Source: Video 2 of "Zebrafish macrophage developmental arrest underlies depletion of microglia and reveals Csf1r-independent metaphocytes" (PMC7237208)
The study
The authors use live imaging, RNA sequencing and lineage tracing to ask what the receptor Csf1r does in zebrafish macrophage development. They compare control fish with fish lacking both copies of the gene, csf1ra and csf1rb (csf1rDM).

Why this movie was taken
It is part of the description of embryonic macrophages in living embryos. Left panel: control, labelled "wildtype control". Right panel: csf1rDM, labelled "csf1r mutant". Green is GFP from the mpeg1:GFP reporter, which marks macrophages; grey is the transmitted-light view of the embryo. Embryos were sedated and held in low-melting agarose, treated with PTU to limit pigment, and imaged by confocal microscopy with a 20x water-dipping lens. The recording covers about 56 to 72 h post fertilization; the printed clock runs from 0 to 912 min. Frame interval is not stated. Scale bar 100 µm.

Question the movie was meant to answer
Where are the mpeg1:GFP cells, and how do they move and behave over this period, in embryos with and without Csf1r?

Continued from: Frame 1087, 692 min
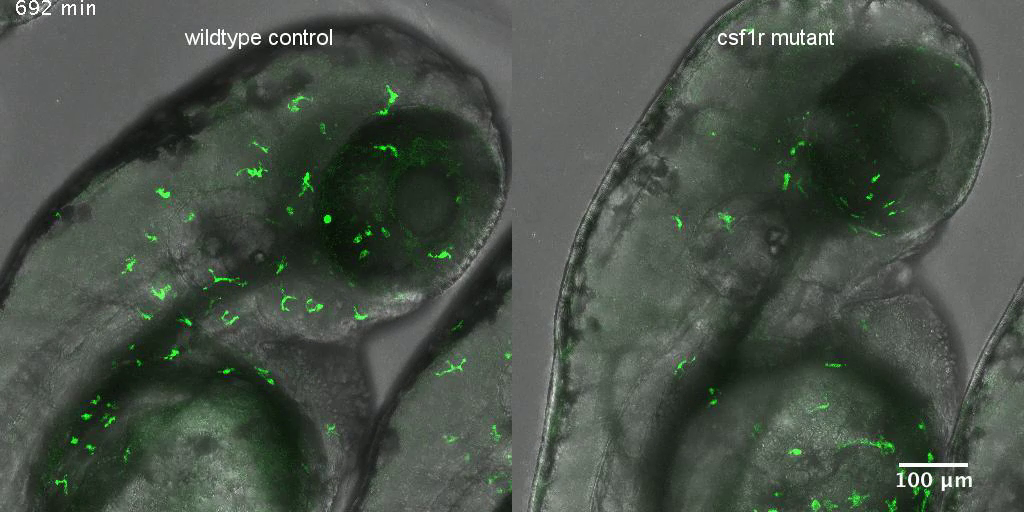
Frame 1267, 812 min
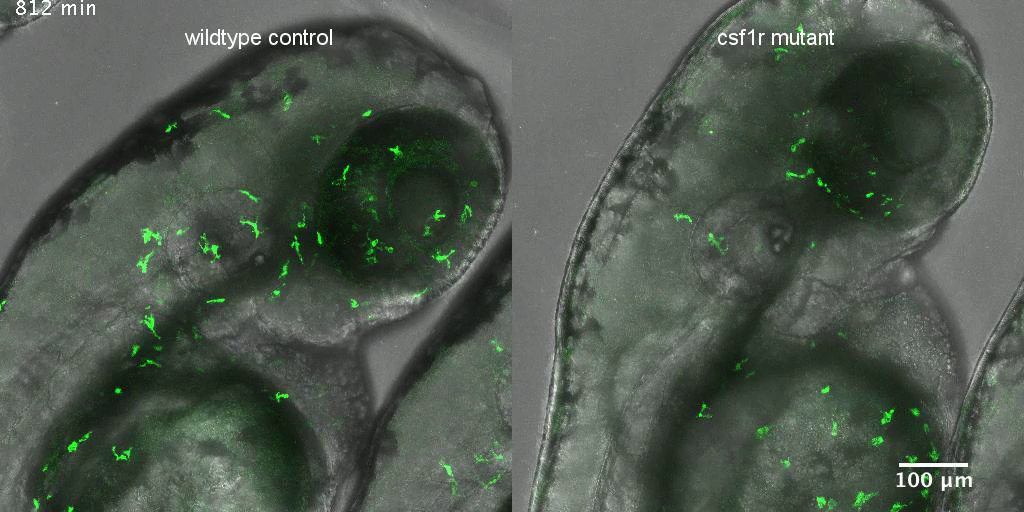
The control macrophage that rounded up at the rear of the eye divides. It stays a smooth sphere about 12 µm across until 700 min, elongates at 704 min, pinches into two lobes at 708-712 min and is two separate bodies by 724 min; both regrow arms and draw apart by 740 min. No other cell comes in between the sphere and the split, and the sequence is the one expected of mitotic rounding and cytokinesis, though the nucleus is unlabelled. One resident cell has thus added to local macrophage number.

Control macrophages also reoccupy the ear: a branched cell on its upper rim at 752 min moves over it by 772 min, opens into a looped form and remains at 812 min, with a second nearby. This site is therefore used repeatedly. Jaw cells crowd at 712 min and then thin out, and few cells remain over the upper head, although changing depth may contribute to both.

In the mutant, the eye-side group looks fuller and more stretched at 812 min, continuing into a line of cells along the lower eye, so its earlier thinning was not lasting loss. Two ear cells come together at about 800 min, then part to about 55 µm. One or two cells lie at the dorsal head edge, but the midbrain remains sparse: motility and contact persist without filling it.

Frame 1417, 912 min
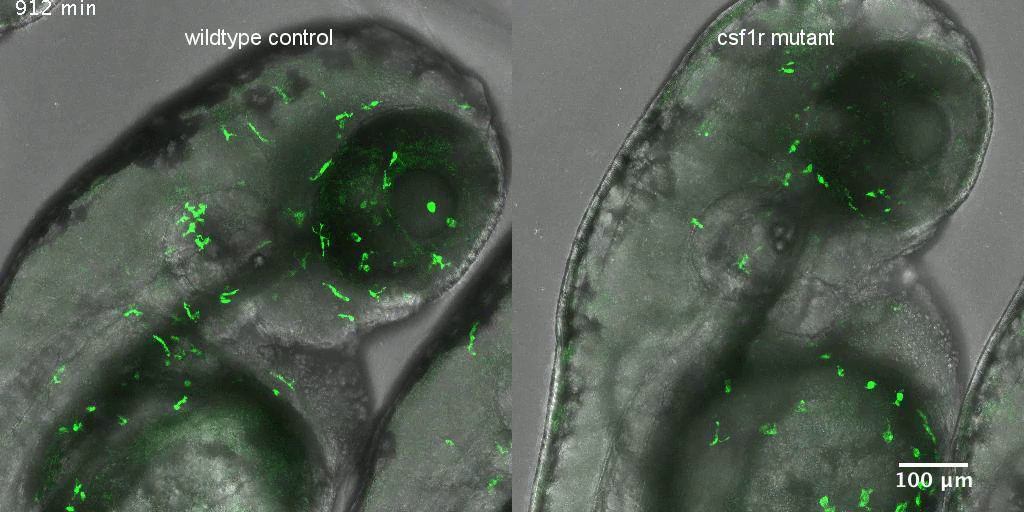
Control macrophages assemble at the ear and hold together longer than in earlier gatherings. The two branched cells over the ear, probably joined by one or more from the group just behind it, converge on its upper rear rim by 844-860 min, arch along it at 876 min, and by 912 min form a touching cluster about 65 µm long. A local cue such as debris or dying cells could hold them, but none is visible. Meanwhile the rest of the group behind the ear breaks up, and some members probably crawl down toward the yolk. A few elongated cells reappear across the upper head, fewer than the ten or so there in the first hours. A bright round cell over the lens appears only at 912 min, so arrival or changed focus is possible.

In the mutant, the two ear cells come within about 35 µm at 876 min, then part to about 90 µm. The eye-side group stays as a line along the back and lower eye, and the midbrain remains sparse. Over 15 h, cells without Csf1r crawl and meet but never fill the head, where they show about ten separate bodies against about 25 in the control, while their yolk is well populated. That points to a shortage in the head rather than everywhere. Poor attraction from the yolk fits, since loss of the ligand Il34 alone leaves more macrophages at their source without changing proliferation (PMC6451432); reduced division in the head is equally unmeasured here.

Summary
Embryonic macrophages colonise the head and yolk early, then alternate between surveying from semi-fixed posts and crawling in bursts, often about 2-3 µm/min. At 0 min control cells already occupy midbrain, eye, ear, jaw and yolk, with about 25 separate bodies in the head, a number that stays roughly level. Their sites change: about ten cover the upper head until 296 min but only three or four after 580 min, partly perhaps through depth, while cells gather repeatedly at the ear and form a touching cluster there by 912 min. One eye-rear cell rounds up by 680 min, pinches at 708-712 min and is two cells by 724 min.

Without Csf1r, mpeg1:GFP cells still form, crawl and meet. One leaves the eye-side group at 344-348 min, crosses about 120 µm of upper head, shuttles there for hours and climbs out by 612 min. Yet the mutant head holds only about 6 bodies early and 10 later, mostly behind and below the eye. Its yolk starts with about as many cells as the control's, ten, and from about 500 min shows more, about 16, so a uniform shortage is too simple. Reduced expansion in the head, poor attraction or retention on the yolk could all contribute.

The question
The movie answers this partly. Location is clear: control macrophages spread through the head, whereas mutant cells are sparse there, though both populate the yolk. The contrast over the midbrain is strongest in the first hours and narrows as the control's upper head thins. Behaviour is also clear in kind: outlines at 8 min label control cells branched or amoeboid and mutant cells only amoeboid, and later mutant cells make short forks but rarely the control's many arms. Basic motility does not need Csf1r: away from the eye, linked steps have a median near 1.4 µm/min in the mutant and 1.1 in control, a rough measure that leaves persistence open. Tissue depth and death are unresolved, division is seen in one control cell and not compared, and one main embryo per genotype cannot show variation.

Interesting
1. Mutant yolk macrophages increase after about 300 min, crowding on the lower yolk by 408-516 min, while the midbrain stays sparse. Csf1r signalling may draw cells off the yolk, as reported for its ligand Il34, whose loss alters distribution but not proliferation (PMC6451432). Confidence is low to moderate, since cells can enter from outside the view and focus changes. Photoconverting yolk macrophages, tracking their exit and counting EdU-positive cells by region would separate leaving from dividing.

2. Control macrophages repeatedly return to the ear, ending as a cluster at 844-912 min; an earlier long-stay cell leaves it at 428-440 min to meet a branched cell behind the eye. Dying cells or debris could attract them. Recurrence is fairly certain; the cause is a guess. A cell-death reporter, or blocking apoptosis, would test whether visits follow corpses.

3. A surveying control macrophage withdraws its arms, stays a 12 µm sphere from 680 to 700 min, and becomes two branched cells by 740 min. Resident cells can thus probably divide at their posts and supply neighbours. Confidence is fairly high, because no neighbour approaches before the split, but it is one event. A nuclear histone marker with faster z-stacks in both genotypes would confirm mitosis and compare its frequency.

